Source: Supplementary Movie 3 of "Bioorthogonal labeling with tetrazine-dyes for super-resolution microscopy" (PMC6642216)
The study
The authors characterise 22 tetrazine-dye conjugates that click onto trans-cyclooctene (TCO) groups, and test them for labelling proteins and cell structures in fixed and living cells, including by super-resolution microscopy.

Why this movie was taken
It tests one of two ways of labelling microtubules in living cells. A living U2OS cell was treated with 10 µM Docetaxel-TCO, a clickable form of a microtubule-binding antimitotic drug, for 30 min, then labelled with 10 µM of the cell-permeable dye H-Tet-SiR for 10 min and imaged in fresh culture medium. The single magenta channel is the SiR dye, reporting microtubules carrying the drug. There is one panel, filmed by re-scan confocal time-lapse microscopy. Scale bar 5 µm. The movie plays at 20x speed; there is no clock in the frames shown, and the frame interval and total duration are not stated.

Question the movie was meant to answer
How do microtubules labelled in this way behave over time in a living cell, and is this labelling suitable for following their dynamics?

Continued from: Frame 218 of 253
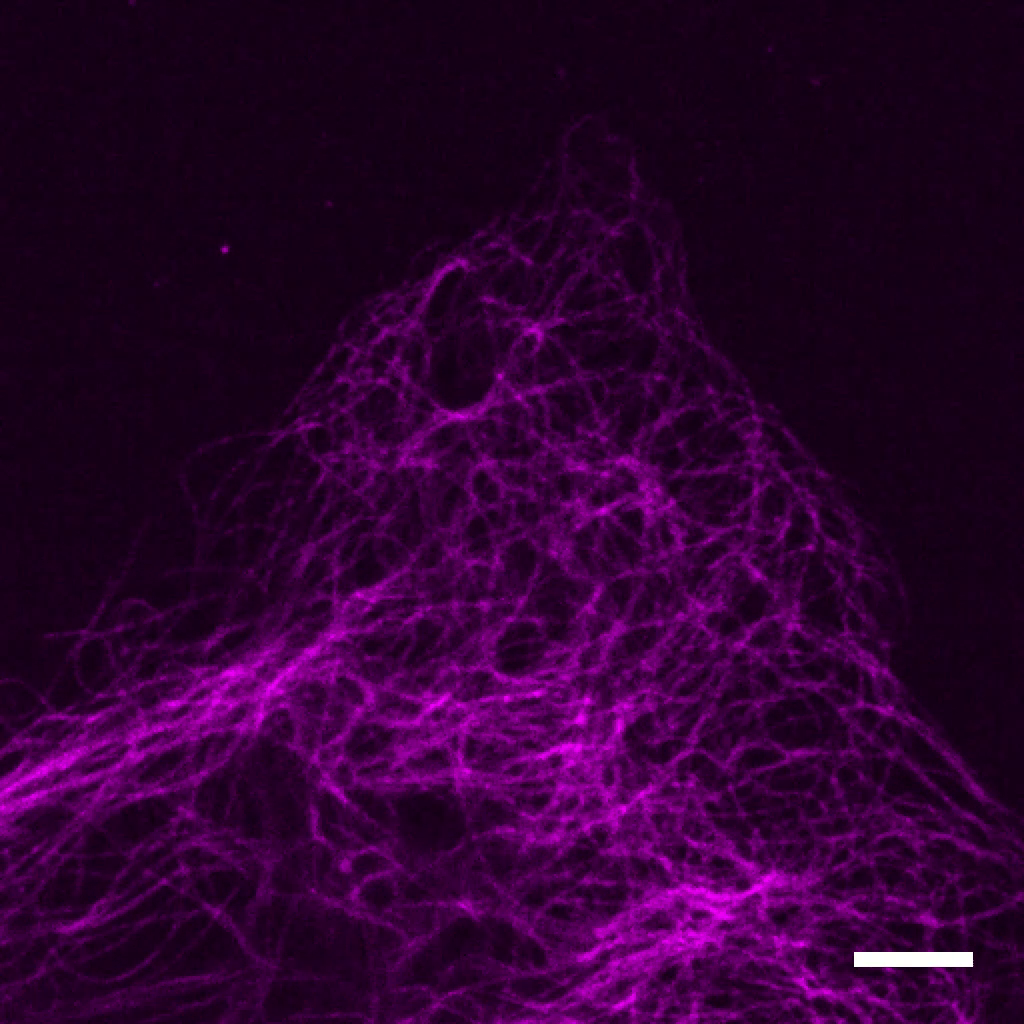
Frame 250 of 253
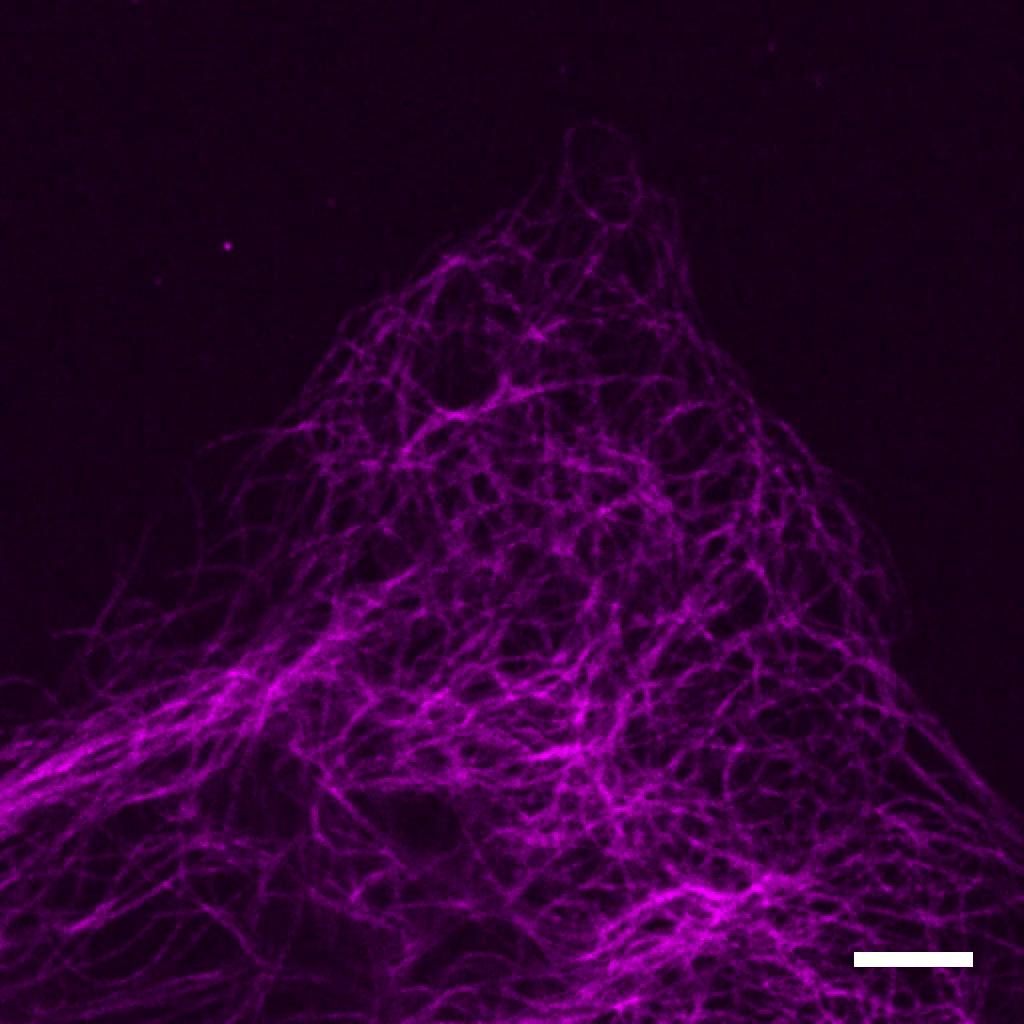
The stabilised tubes gather again rather than continuing to disperse, so the loosening in the last interval was another reversible phase. The deep focus tightens into thick, arched strands. In the central interior, a short crosswise strand brightens by mid-interval and persists, while an oblique bundle beside it becomes better aligned, probably through sliding or tension.

Of the rounded gaps in the interior, the upper one is partly crossed by filaments, while the larger one below the straight edge of the mesh stays clear. In the protrusion, thin tubes veil the upper part of the long opening in the second half, but it does not close: it remains much darker than the surrounding mesh. Its smooth lower border thickens as strands join into a long, gently arched bundle. A body that excludes microtubules could still be holding these spaces open.

At the tip, the arch and the upright filament join into a nearly complete ring, so its dimming was not simply bleaching. The shortened marginal filament still ends freely, with no regrowth, so that loss has outlasted any brief change of focus. The label therefore follows bending, sliding and bundling well, though in drug-stabilised polymer; whether native end dynamics persist remains unresolved.

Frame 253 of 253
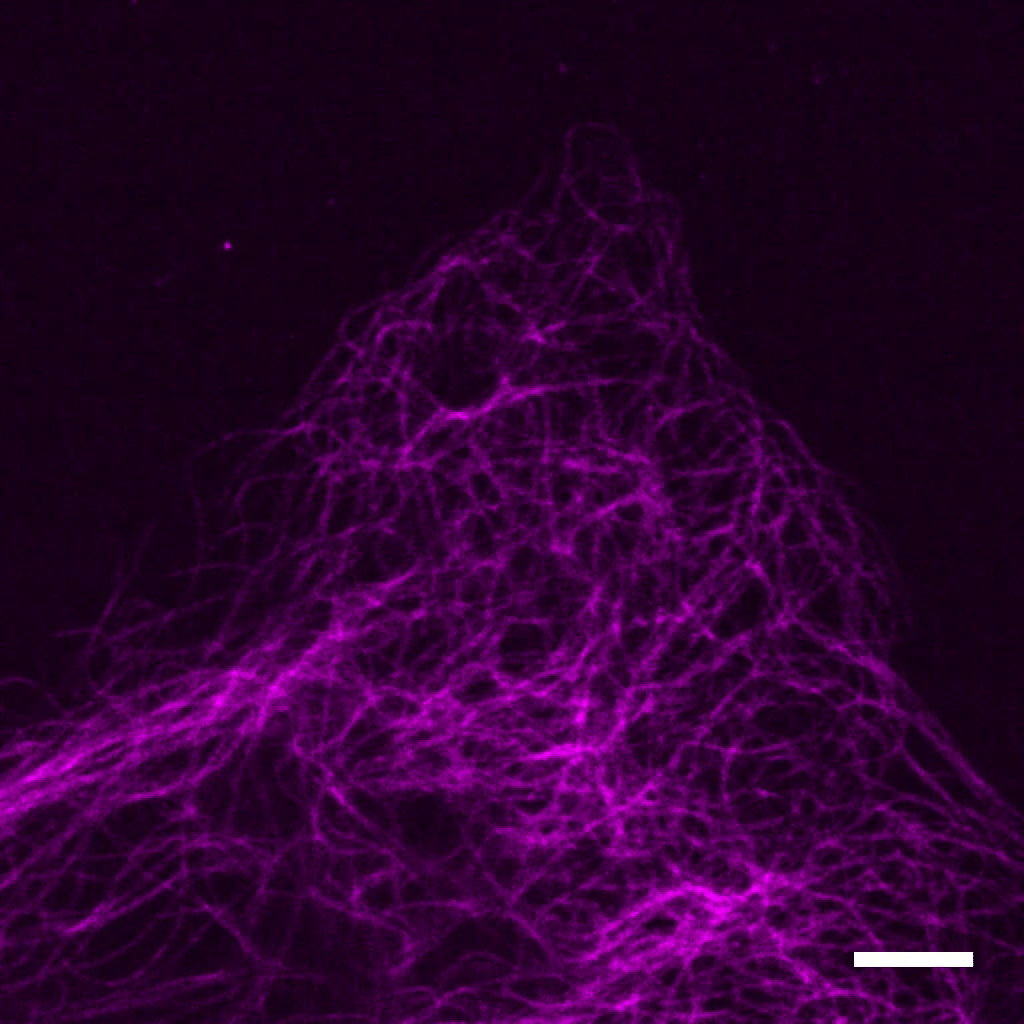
Over these last three frame steps the stabilised array barely changes, so the larger bundles outlast the fine mesh around them. The deep focus, the crosswise strand and the arched bundle in the protrusion all keep their places, while thinner tubes between them still shift. In the central interior, filaments part by the next frame to leave a small gap that stays open and becomes rounder. Toward the opposite flank, a few oblique strands draw into closer parallel alignment. Local sliding or bending would probably do this, and an unlabelled organelle could be pushing the mesh apart, though a slight focus change is possible.

The far end of the arched bundle fades and the tip ring dims a little, but neither shows clear end shortening. The drug-borne label therefore still resolves polymer rearrangement at the end of the recording. Taxanes suppress dynamic instability in other live cells (PMC4015978), so the mostly paused ends at this stage, set against only a few sudden end losses earlier, cannot be taken as normal microtubule behaviour.

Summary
In this living U2OS cell, docetaxel stabilises microtubules and carries the SiR label, so the movie shows drug-bearing polymer pushed and bent by forces in the cytoplasm. Motors are the probable main source; in LLC-PK1 cells dynein rather than myosin makes most local bends (PMC4790857). There is no clock, so times are frame numbers.

At frame 1 the array fills the cell from thick interior bundles to fine looping filaments in the protrusion. By frame 58 a hooked bundle at the flank has straightened into a rod; it splays by frame 90 and partly regroups by 122. Around 154 the central bundle unravels while curved tubes stack along the large gap in the protrusion. The deep focus keeps its place throughout, spreading at 218 and gathering into arched strands by 250. Two outlying filaments lose their ends: an arched one recedes between 66 and 92 to a stub, and the marginal one loses roughly 2 µm between 156 and 160; neither recovers. The overall scaffold survives to frame 253, while its signal falls smoothly by about a quarter.

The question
The movie answers this partly. The labelling is suitable for following movement of stabilised polymer: filaments and bundles stay resolvable over a low background through all 253 frames, with no loss of sharpness as the signal falls. That even decline fits bleaching or dye loss, and limits the finest strands.

End dynamics are sparse and abnormal. Small advances and retreats of the marginal filament (frames 33, 58 and 154) could be growth, sliding or focus. The two lasting end losses fit shortening or breakage, but sliding or tilting out of focus is not excluded. In the study's companion recording of COS7 cells labelled through EMTB without docetaxel, a single filament end extends and withdraws by about 4 µm, so such excursions can be seen with this imaging; here the ends are mostly paused. That is not a strict control, because cell type and label differ and EMTB itself binds microtubules. Taxanes suppress dynamic instability in other live cells (PMC4015978), so this label cannot be assumed to report native dynamics.

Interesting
The marginal filament's sudden loss between 156 and 160 comes just after it met its neighbour, and the cut end then stays put to 253. A taxane-stiffened tube may have snapped or been severed. I am fairly sure of the loss, but not its cause. Fast z-stacks with an end marker such as EB3, and katanin or spastin depletion, would test this.

A ring about 3 µm wide and 4 µm long stands at the protrusion tip by frame 250. It is assembled from at least two filaments: the 1 µm loop of frame 1 opens by 74, a neighbour curls over into an arch by 90, and this joins an upright filament after about 195. Tubes may be curling against the cortex. Confidence is good for the sequence, low for the cause; a membrane marker and z-stacks would help.

The gap in the protrusion keeps a smoothly curved lower border from the start to frame 253, lined by an ever thicker bundle. An organelle or vacuole could be bending the tubes around it. Confidence is moderate; membrane and organelle dyes imaged alongside would tell.

